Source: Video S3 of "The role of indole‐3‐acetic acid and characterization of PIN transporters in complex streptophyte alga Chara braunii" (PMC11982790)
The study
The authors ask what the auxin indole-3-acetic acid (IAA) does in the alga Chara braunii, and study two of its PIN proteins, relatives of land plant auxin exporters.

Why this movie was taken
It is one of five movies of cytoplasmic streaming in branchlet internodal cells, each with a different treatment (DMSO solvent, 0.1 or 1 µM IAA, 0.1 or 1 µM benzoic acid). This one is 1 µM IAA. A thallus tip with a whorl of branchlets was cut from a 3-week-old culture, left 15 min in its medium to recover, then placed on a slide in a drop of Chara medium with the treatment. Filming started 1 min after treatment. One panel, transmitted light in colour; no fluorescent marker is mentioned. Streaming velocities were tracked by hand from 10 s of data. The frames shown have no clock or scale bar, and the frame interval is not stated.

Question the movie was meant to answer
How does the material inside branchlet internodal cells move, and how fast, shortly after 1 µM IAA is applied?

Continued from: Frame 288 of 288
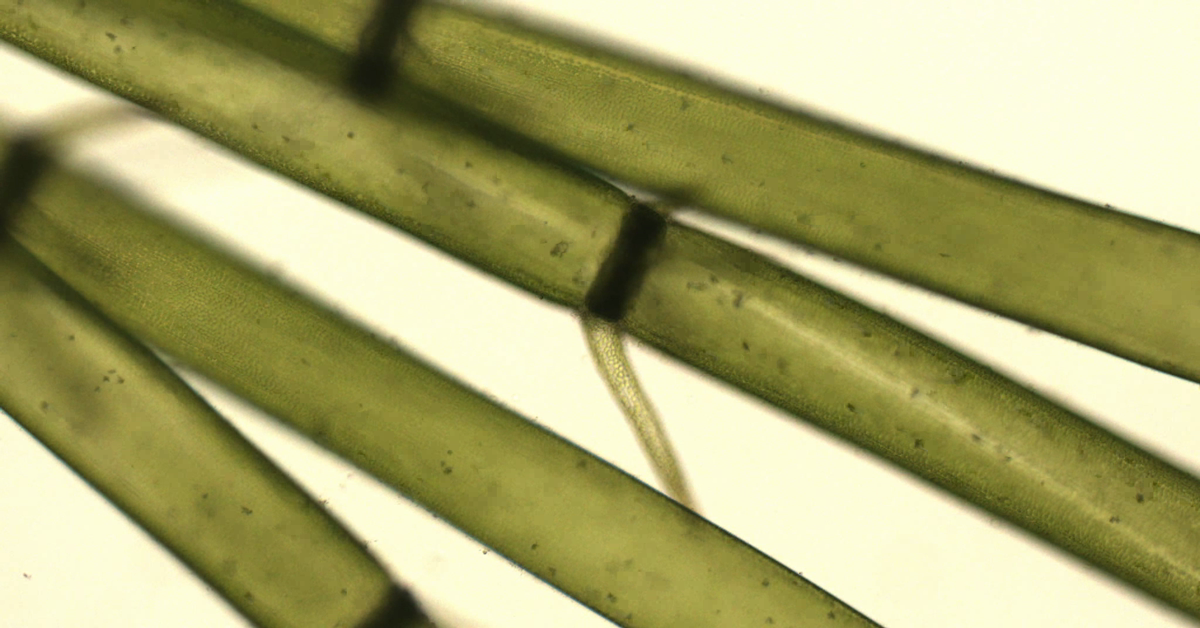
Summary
Each branchlet internode is one giant cell whose endoplasm circulates continuously between anchored, unmoving chloroplasts and the central vacuole. In characeans generally, myosin XI moving along actin bundles drives this flow. Opposed streams run from the first frames in the central internodes above and below the node and in the branchlet beside them, and both directions also appear in the other two branchlets in view, partly as overlapping near and deep streams. Speeds graded across the cell: inclusions on the pale neutral line moved about a tenth to a sixth as far as those on the flanks. Below the node, inclusions swung along the end wall at frames 82–110 and crossed from the bract-cell flank toward the far flank at 141–171 and 227–288; above it, a cluster made the mirror-image turn at 227–288. Walls, nodes and wall-attached specks stayed put, so this was flow, not drift. There was no arrest, reversal or surge, and cells looked turgid throughout. Abrupt changes in chloroplast grain were compression.

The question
The movie answers how material moves clearly, and how fast only partly. It moves as opposed streams separated by a slow neutral strip, in a loop within each cell, with visible end turns. Pace was constant: one far-flank inclusion followed from about frame 80 to the end kept its speed within a few percent. Below the node the far arm ran somewhat faster than the inclusions followed on the bract-cell flank, which covered about two-thirds to nine-tenths of its distance. I cannot give a speed without a scale bar and frame interval. Streaming clearly persists under 1 µM IAA. If the paper's movies share magnification and frame interval, which is not stated, typical inclusions here travel only about 4% farther per frame than in the DMSO movie, and the fastest tenth about a quarter farther; the 1 µM benzoic acid movie shows much of that rise (about 16%). With one film per treatment compared here and different cells in focus, this cannot separate an IAA effect from plant-to-plant variation or acid loading. There is also no pre-treatment footage, so a response completed before filming would be missed.

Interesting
1. The neutral line is not uniformly slow. One inclusion near its head creeps toward the node, slows and stops by about frame 165, while two farther along creep away, one gaining modest speed and the other speeding up mid-movie and then slowing. Above the node, an inclusion starting almost at rest beside the line more than doubles its speed as it is drawn into the outgoing arm. This could mark a stagnation point near each end turn. Sure of the motions, moderately sure of the cause, since the stopped inclusion might have stuck; test with flow modelling and longer tracking.

2. Streams keep the same direction on each flank across the central node, so arriving and departing endoplasm face each other there and turn in mirror image (frames 227–288). In other characeans, chloride transfer across nodes rises with streaming speed in the supplying cell (PMC4958633), so this could aid exchange through plasmodesmata. Sure of the directions, unsure of the function here; test with a photoactivated tracer, with and without streaming inhibited.

3. Inclusions within one arm travel at different speeds (frames 141, 180, 227), even when equally far from the neutral line in projection. Depth, size or location in endoplasm versus vacuole could explain this. Sure of the spread, not its cause; test with tonoplast labelling and depth-resolved tracking.

